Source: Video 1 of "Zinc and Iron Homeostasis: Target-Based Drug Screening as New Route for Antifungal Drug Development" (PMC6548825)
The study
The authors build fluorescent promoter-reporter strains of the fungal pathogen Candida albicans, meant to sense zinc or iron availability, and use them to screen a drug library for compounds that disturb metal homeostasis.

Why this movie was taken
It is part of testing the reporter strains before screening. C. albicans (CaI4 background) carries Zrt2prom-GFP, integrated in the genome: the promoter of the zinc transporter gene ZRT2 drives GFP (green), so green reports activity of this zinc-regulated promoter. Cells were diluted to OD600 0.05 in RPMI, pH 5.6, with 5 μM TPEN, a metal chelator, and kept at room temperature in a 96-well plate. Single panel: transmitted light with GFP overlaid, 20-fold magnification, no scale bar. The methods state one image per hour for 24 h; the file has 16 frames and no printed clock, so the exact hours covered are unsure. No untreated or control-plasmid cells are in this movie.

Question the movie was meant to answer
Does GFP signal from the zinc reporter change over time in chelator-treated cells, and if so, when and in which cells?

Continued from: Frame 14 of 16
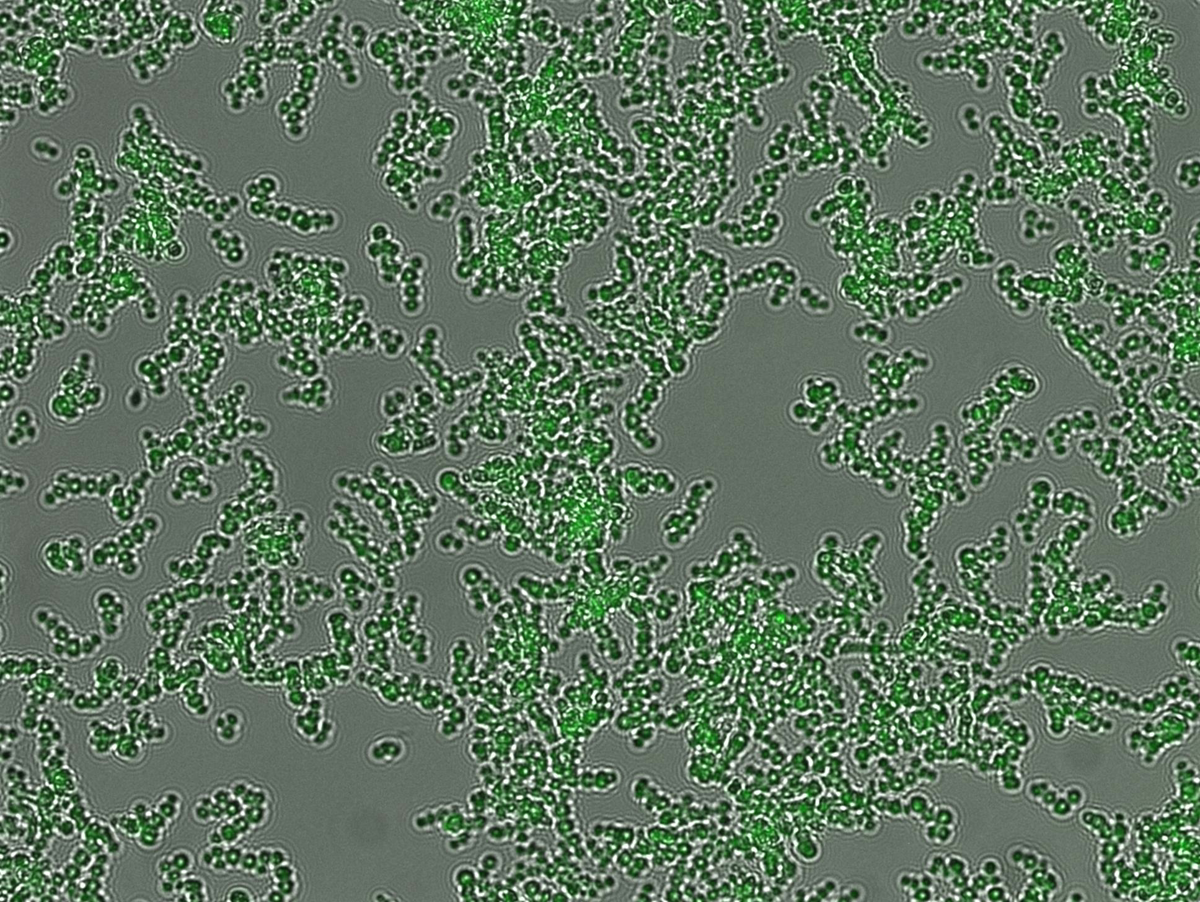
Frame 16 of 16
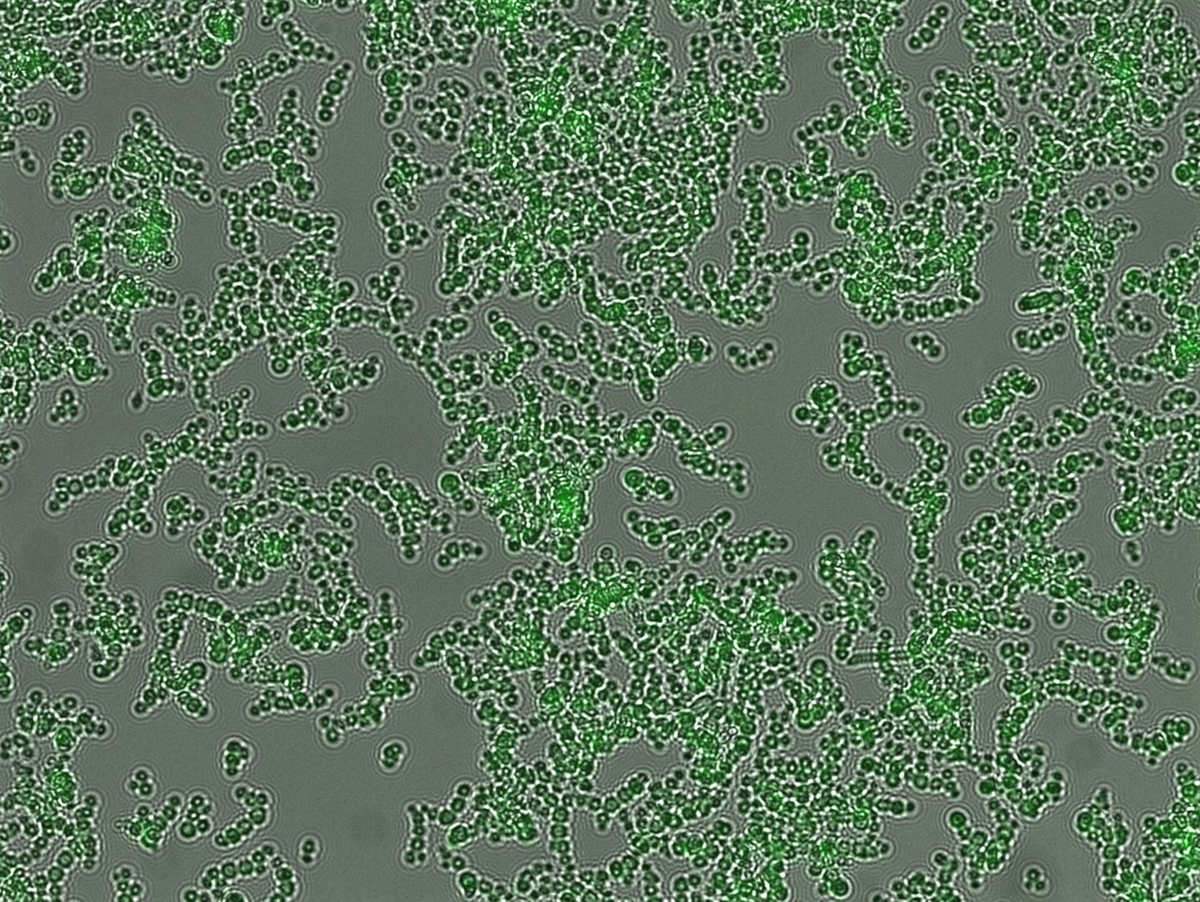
The population is still rearranging far more than it divides, with only about a tenth more cells, and ZRT2-promoter reporter output stays roughly level. The bright central cluster loses its bridge to the group below, one arm of the branched group beside the gap becomes a separate short cluster, and groups above merge into a broad, flatter sheet. Some tiny isolated groups may have gained a bud, but several chains keep nearly the same cells. One large rounded cell stays at the central cluster's edge while its neighbours shift, so anchorage probably varies.

GFP persists in flat chains without a clear further gain. The brightest patches remain in piled-up cells, but this large edge cell and a few others standing free of overlap are also bright, so signal differs with cell size as well as with crowding. Their greater thickness probably contributes. Synthesis probably continues near balance with slow dilution, although stable GFP could persist after promoter activity falls. New cells remain yeast-form, and the presumed dead cell is still shrunken and without GFP.

Over the movie, reporter signal spread gradually through growing groups, unevenly between cells and without a sharp switch. This fits progressive zinc limitation, but without untreated cells it cannot be assigned to TPEN.

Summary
Zinc shortage is known to activate Zap1, which binds and drives the importer gene ZRT2 (PMC2688839); here GFP reports that promoter while TPEN chelates zinc and other metals. At frame 1 the population was mostly single or budded yeast cells with weak, patchy signal. Through about frame 7 the cells kept dividing despite the chelator, and their daughters stayed attached as chains and branched groups. Reporter signal reached most groups by frame 5 and nearly all by frame 9. Raising it through these divisions required new GFP synthesis, probably as limited zinc was shared among more cells.

From about frame 9 division slowed but did not stop: cell number grew by roughly 24% per frame near frame 7 and about 5% per frame at the end. Loosely held groups drifted, merged and broke apart. In cells of similar size and focus, GFP rose by about a third from frame 7 to 9, was nearly flat to frame 12, rose by about a tenth by frame 13, then stayed roughly level. Accumulation as dilution fell could explain the later rise without a higher promoter rate. New growth was almost all yeast-form, apart from a few elongated branches in frames 3–6. At the stated hourly interval, frames 5, 9, 13 and 16 would be 4, 8, 12 and 15 h after frame 1, but actual hours are uncertain.

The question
Partly answered. Reporter signal does increase: it is weak in a minority of cells at frame 1, present in most growing groups at frame 5, in nearly every group at frame 9, and in more individual cells at frame 13. Frame 16 shows no clear further gain. The rise is gradual, with no sharp onset, and neighbours differ in brightness. Thin, flat chains are the best evidence, because overlapping cells exaggerate signal in clumps; focus shifts also limit comparison. One shrunken, presumably dead cell stays at background throughout, so the rise is not a uniform display change.

The movie cannot show that TPEN caused the rise. The paper's other movies help only indirectly, because they use an iron-linked HAP43 reporter. Its untreated cells fill the field by frame 11 while their signal falls, whereas with TPEN they grow more slowly and signal climbs. This suggests that chelation, rather than growth alone, slows division and drives that reporter, and that TPEN does not act on zinc alone. Untreated, zinc-restored and promoterless-GFP cells of this strain, with per-cell measurement, would resolve the cause.

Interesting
1. Daughters stay attached in chains (frames 5–16). Chelation impairing Ace2, a zinc-finger regulator of septum-degrading enzymes, is one idea, but untreated cells of the HAP43 reporter strain also form attached groups and short chains by frames 4–7. Strain or medium is therefore the likelier cause, and any TPEN effect would be on degree. Compare chain length in this strain with and without TPEN and added zinc, stain septal chitin, and measure Ace2 targets.

2. Related cells in one group differ in brightness, and larger cells are brighter (frames 5–16). One large cell at the central cluster's edge appears to enlarge between frames 9 and 13 and is among the brightest. Thickness alone could explain much of this; older mothers keeping more GFP, or early Goliath-like enlargement, are other guesses. Large cells remain only a few per cent and occur in the untreated movie too, so I would not call this a zinc response. Track lineages in a single-layer microfluidic chamber with a constitutive second reporter and a zinc sensor.

3. Filaments present at frame 1 produce rounded buds by frame 3, while one of them also extends elongated branches through frame 6. They may be left over from preculture and mostly reverting to yeast growth in acidic, cool medium. A few filaments also extend in the untreated movie, so TPEN is not needed for them. I am confident of the budding, but not of its cause. Vary pH, temperature and TPEN separately, and follow a hyphal reporter such as HWP1prom-GFP.

